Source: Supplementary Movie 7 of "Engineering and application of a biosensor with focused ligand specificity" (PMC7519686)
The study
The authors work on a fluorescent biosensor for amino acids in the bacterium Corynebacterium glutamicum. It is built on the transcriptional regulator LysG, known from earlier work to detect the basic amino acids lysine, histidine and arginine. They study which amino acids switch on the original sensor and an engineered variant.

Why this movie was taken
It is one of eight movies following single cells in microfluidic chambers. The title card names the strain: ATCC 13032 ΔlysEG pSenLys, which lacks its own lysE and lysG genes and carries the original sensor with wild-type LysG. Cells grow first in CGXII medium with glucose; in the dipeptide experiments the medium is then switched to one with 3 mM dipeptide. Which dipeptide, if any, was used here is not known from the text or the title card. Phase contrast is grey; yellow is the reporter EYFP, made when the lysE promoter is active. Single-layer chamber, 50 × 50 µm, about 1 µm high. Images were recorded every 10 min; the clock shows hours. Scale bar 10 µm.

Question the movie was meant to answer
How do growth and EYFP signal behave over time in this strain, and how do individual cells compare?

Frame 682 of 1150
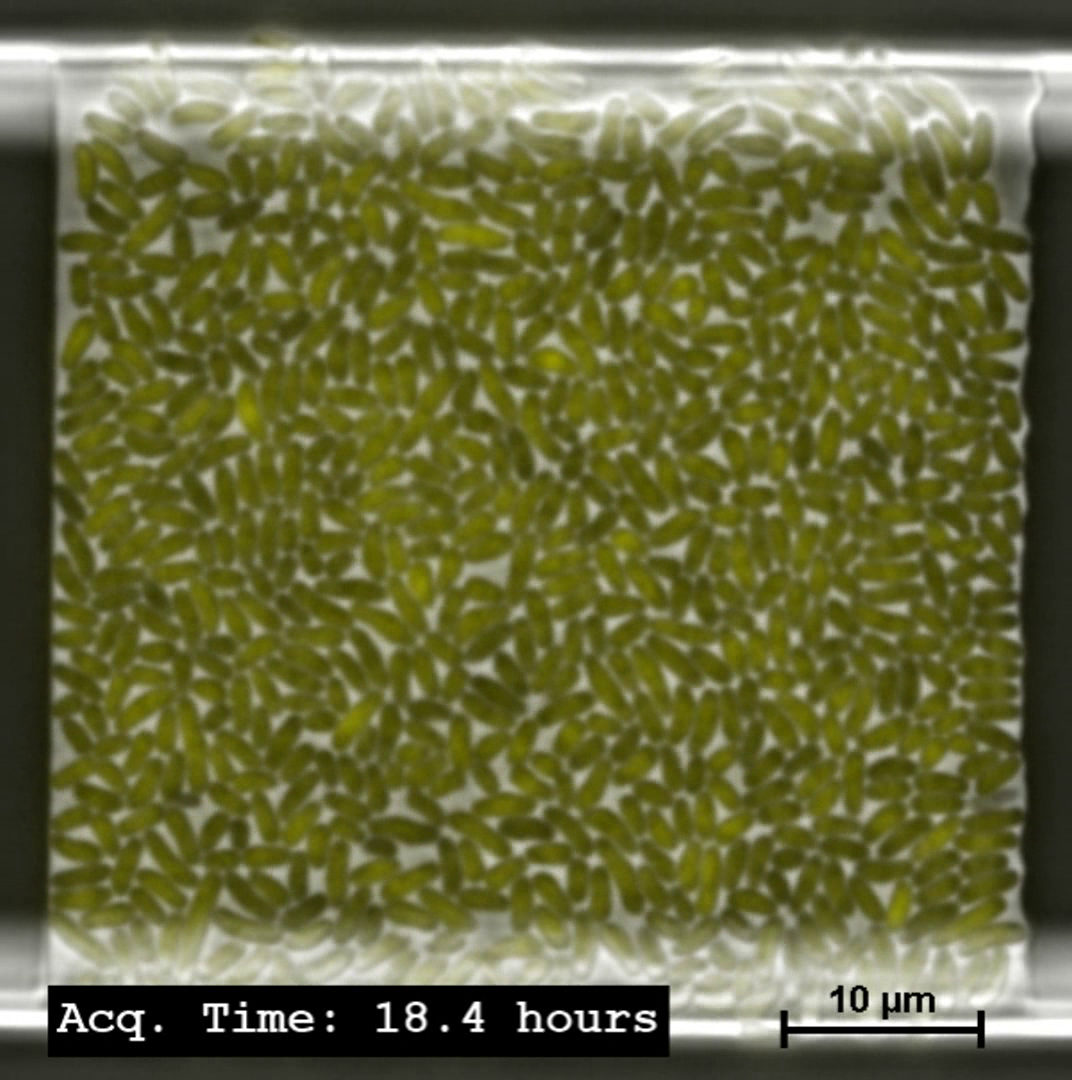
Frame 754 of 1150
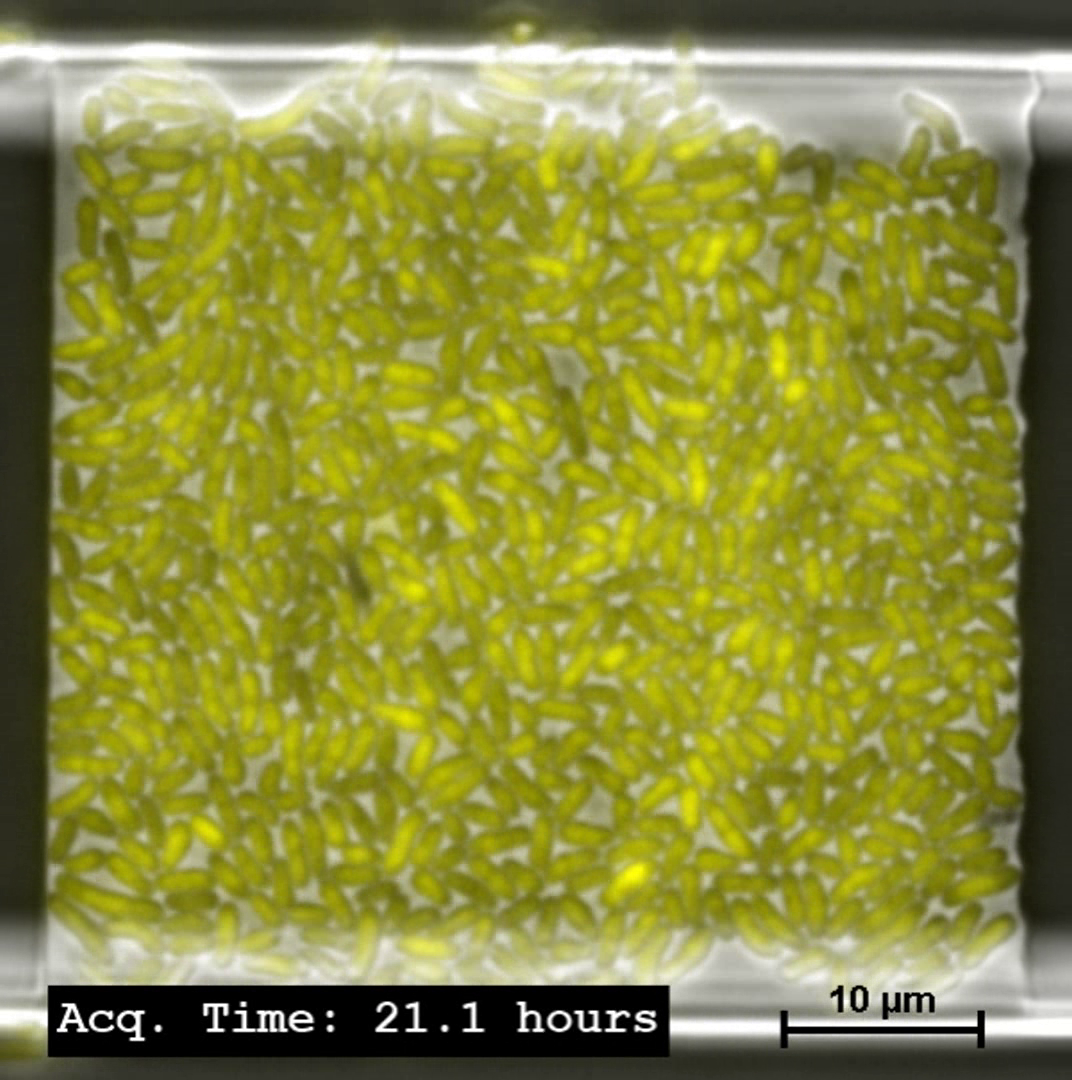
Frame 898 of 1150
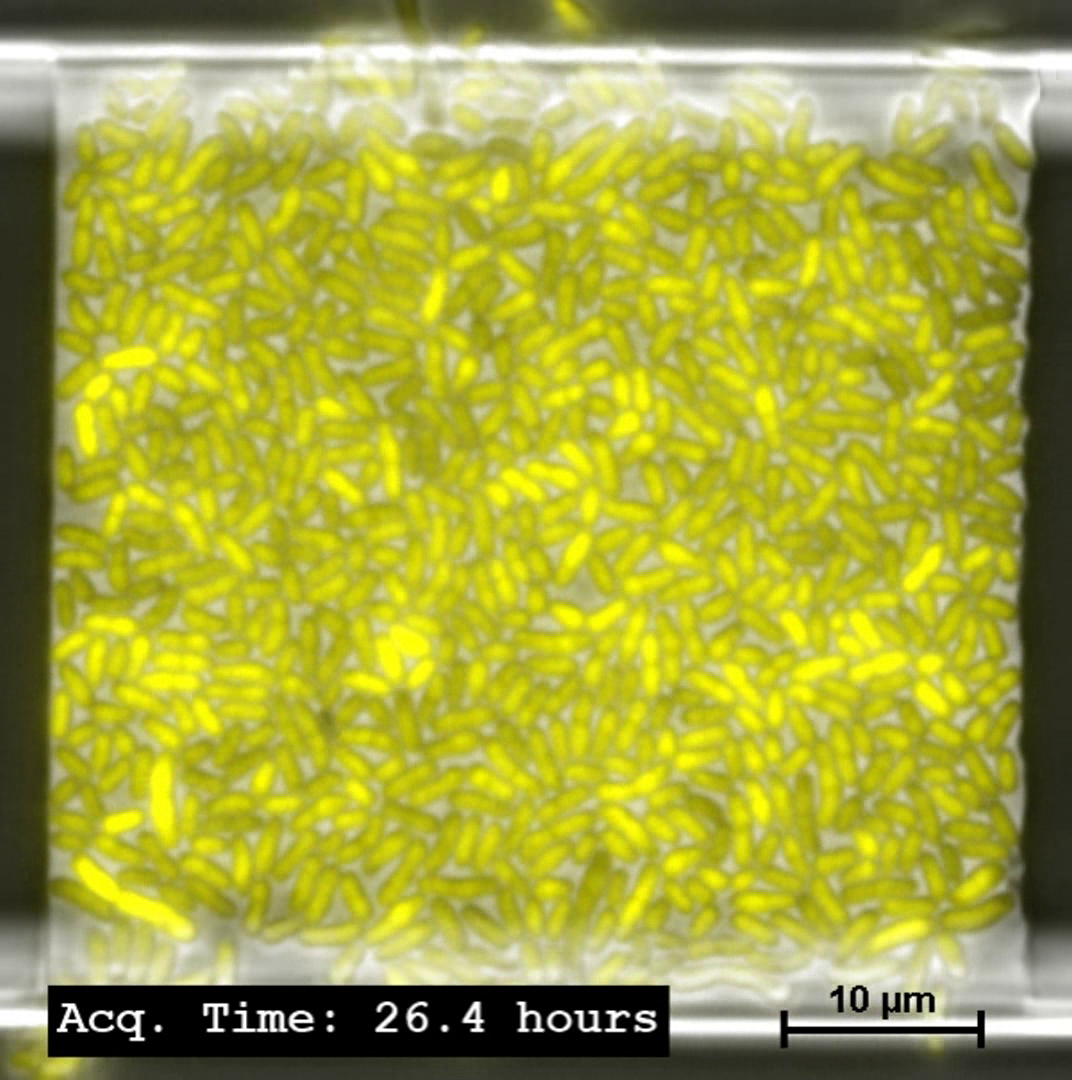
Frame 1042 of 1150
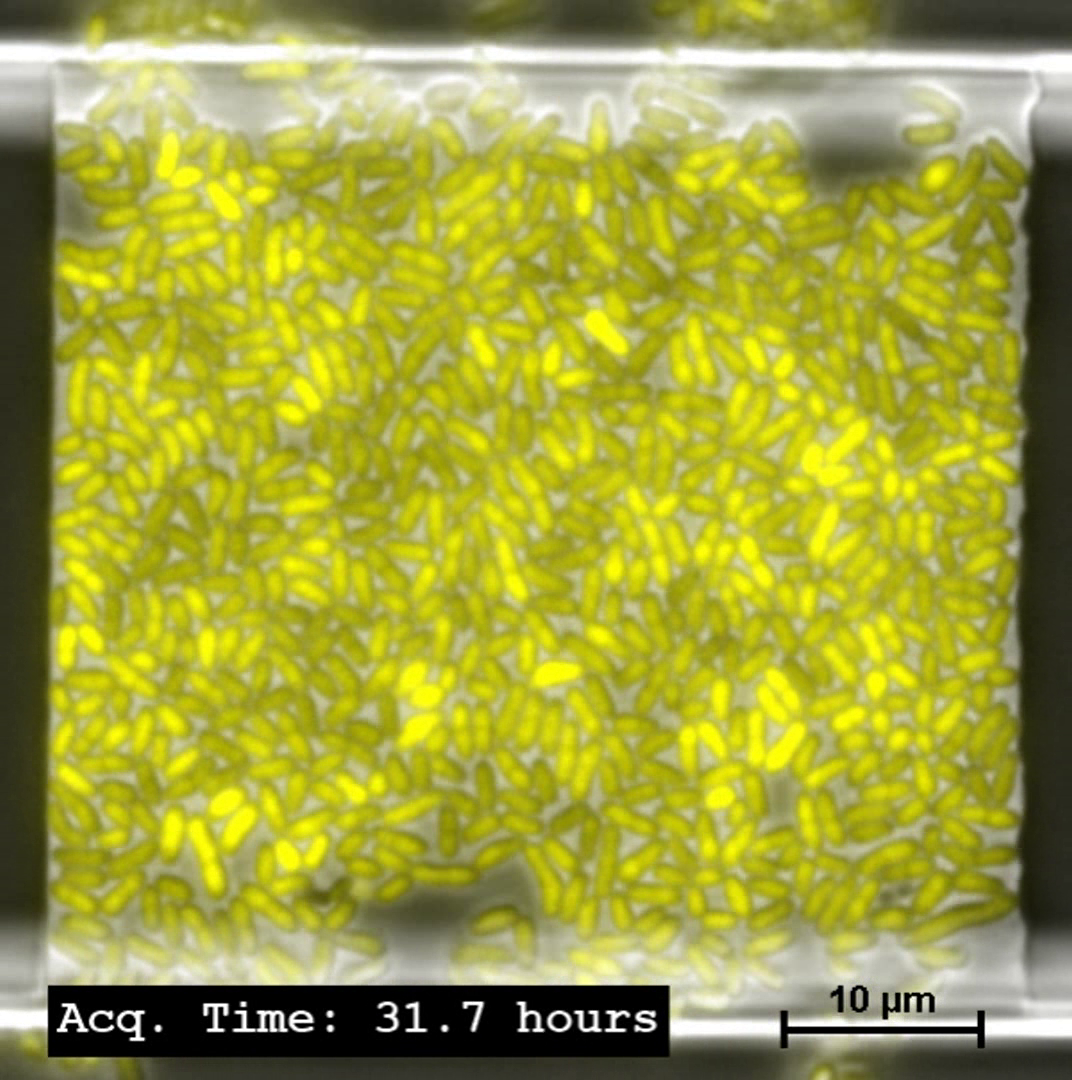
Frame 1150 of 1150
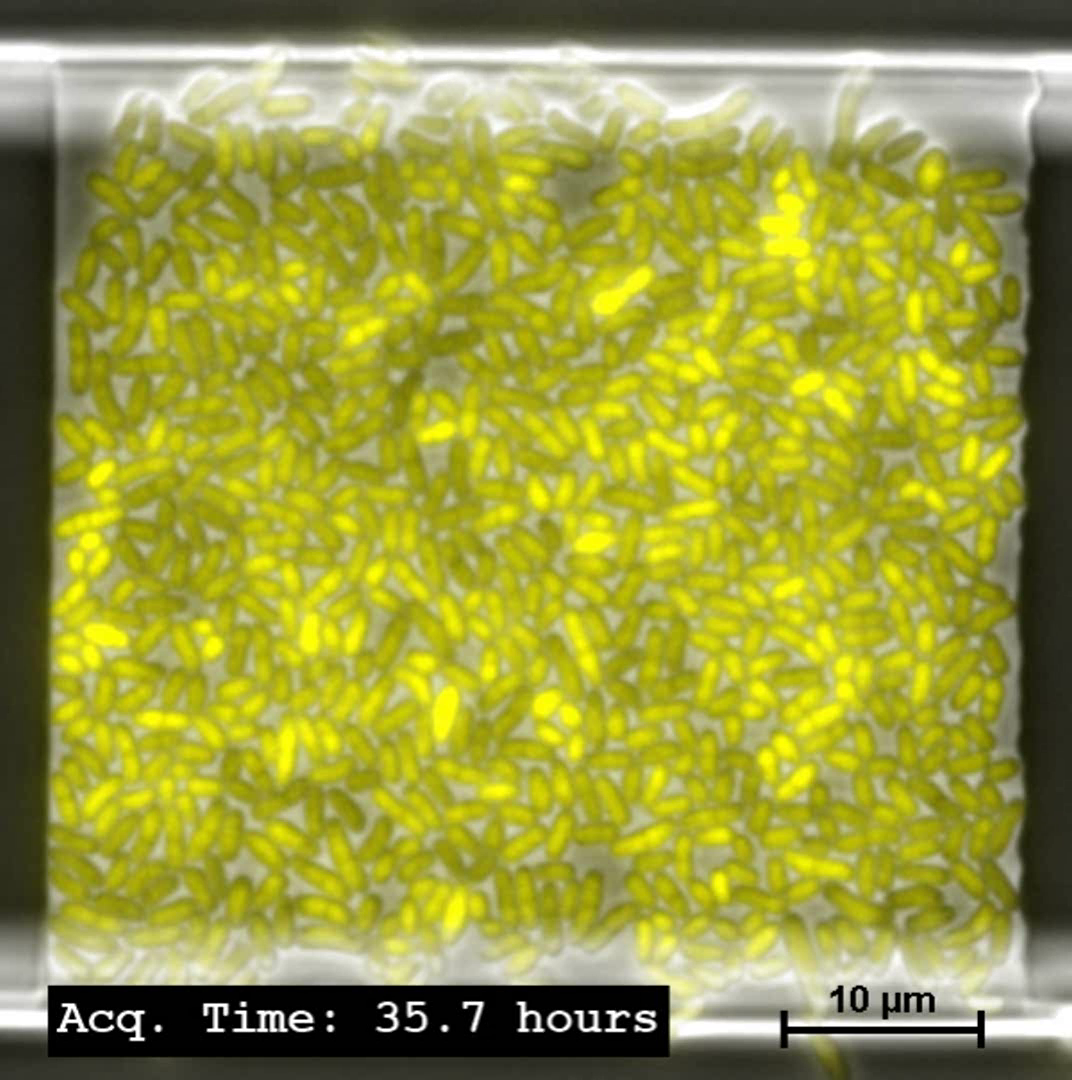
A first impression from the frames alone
A dim patch that may be a low-expressing lineage persisting for about 13 h. Seen: one or two long, dim rods lie against this wall at 22.4 to 23.4 h. Dim rods stay in this neighbourhood at 24.7 to 26.1 h, form a file of several at 29.4 to 30.7 h, and a dim patch remains next to the wall at 34.4 to 35.7 h. They are clearly dimmer than their neighbours but not dark, and they appear to have multiplied, unlike the thin dark cell. Established knowledge: stable EYFP and plasmid copy number pass to daughters. Inference: a heritable low state, from low plasmid dose, a promoter or LysG mutation, or poor peptide uptake or cleavage. The notes mention only scattered dim rods. The sampled frames do not prove continuous descent.

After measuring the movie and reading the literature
Dim wall bacteria: brief memory, not proven lineage
A dim bacterium beside the chamber wall can be followed by eye to a pair of dim rods about 7.7 hours later, but being at the wall itself lowers the reading, brightness across the layer is remembered for only about 2 to 3 hours, and the dim patch at the end could not be linked to them.

The claim of one dim lineage lasting 13 h is not shown: 0 of 9 traces from the final dim patch give usable descent from the early dim cells. My first automatic chain for the middle part was also wrong. An audit found it placed both rods of the 30 h file on one brighter cell, with 29% overlap at one step. I have withdrawn it.

The dim cells themselves are real. After the switch to His-Ala, a few rods beside the smooth left wall stay darker than their neighbours at 22.4-23.4 h, and a file of dim rods lies there at about 30 h. Following them by eye, unblinded, one wall cell leads through 24 consecutive images (7.7 h) to the file, its followed rod reading 0.67-0.83 of the frame median. This is one lineage, with a weak stretch at points 37-41. It does not start from the conspicuous long pair, which appears to move inward and brighten within 4 h.

The wall is a serious confounder. Cells within 30 px of either wall have a median near 0.8, and against cells near the same wall the followed rod is only at the 6th-36th percentile. Yet the wall is not always dark: late in the movie some cells touching it are very bright. The final patch is common, as 53 neighbourhoods in its frame are dimmer.

Across the layer, brightness is inherited for a short time. With one value per founder and wall position removed, ancestor and progeny correlate at 0.58 after 2 h (533 founders) and 0.47 after 3 h (207), above neighbour controls of 0.28 and 0.21. By 6 h it is 0.11 (34 founders). Interior cells give 0.39 at 2 h and 0.00 at 4 h. Stricter linking gives higher 2 h memory, 0.68, but too few founders later; impossible family sizes show that tracks merge. Longer memory is therefore untested, not excluded. Of the dimmest tenth, 45 of 54 founders rose in 2 h. Movie 3 shows similar short memory, though 13 dim-ancestor cases there had not recovered fully at 6 h.

Seen: dim rods, one by-eye lineage, brief memory, a wall effect. Untested: EYFP dilution, plasmid dose, uptake or mutation as the cause. The paper calls this response homogenous and plots one peak; Supplementary Fig. 3 shows other conditions. Inherited reporter levels over several generations are known in E. coli (PMC10359894), so this is a modest case of a known kind.

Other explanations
1. Wall position alone (shading, less stray light, local medium), about 20% as the sole cause. For: both walls read about 0.8, and in the founder table dim founders sit by walls. Against: some cells touching this wall at the end are very bright, the late patch is off the wall, and memory survives wall correction. 2. A dim state lasting many hours (plasmid dose, uptake), about 10%. For: one by-eye lineage stays at 0.67-0.83 for 7.7 h. Against: it stays at the wall, so position is confounded; n=1. 3. A stable mutant clone, about 5%. Against: most dim founders' progeny rise; for this one lineage it is not excluded. 4. Dormant or dying cells: unlikely, the followed wall cell divides by eye. 5. Unrelated dim cells: likely for the long pair versus the later file, open for the late patch.

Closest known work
PMC10359894 (passages opened) is nearest in biology: E. coli mar-YFP sub-trees of similar level persist for several generations; here the organism and sensor differ and promoter activity was not separated from dilution. PMC3895001 (passages opened) is nearest in system: C. glutamicum, eYFP amino-acid sensor, 1 µm chambers, lineage trees, growing non-producing cells; the passages read give no memory time. PMC10960800 (passages opened): plasmid-driven GFP heterogeneity in E. coli. PMC7932692 (abstract only): sister-cell inheritance in bacteria. Left as new: only a short-memory estimate for LysG sensors in two movies.

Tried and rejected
Withdrawn after audit: the unbroken parent chain of the file and the recovery series of the wall cell (audit), and the longer memory values in a check, which count cells rather than founders and are not corrected for wall position (a check interior r 0.19 at 4 h, 54 founders, and -0.35 at 6 h, 15 founders). Phase-based flow replaced by EYFP-based flow. Backward flow of the late patch lands near the lower wall cells and the bright cell, with merged traces; not used. Forward chains of five of six seeded objects broke. Checks failed and were rerun (25, 26). Growth rates of dim cells were not measured.

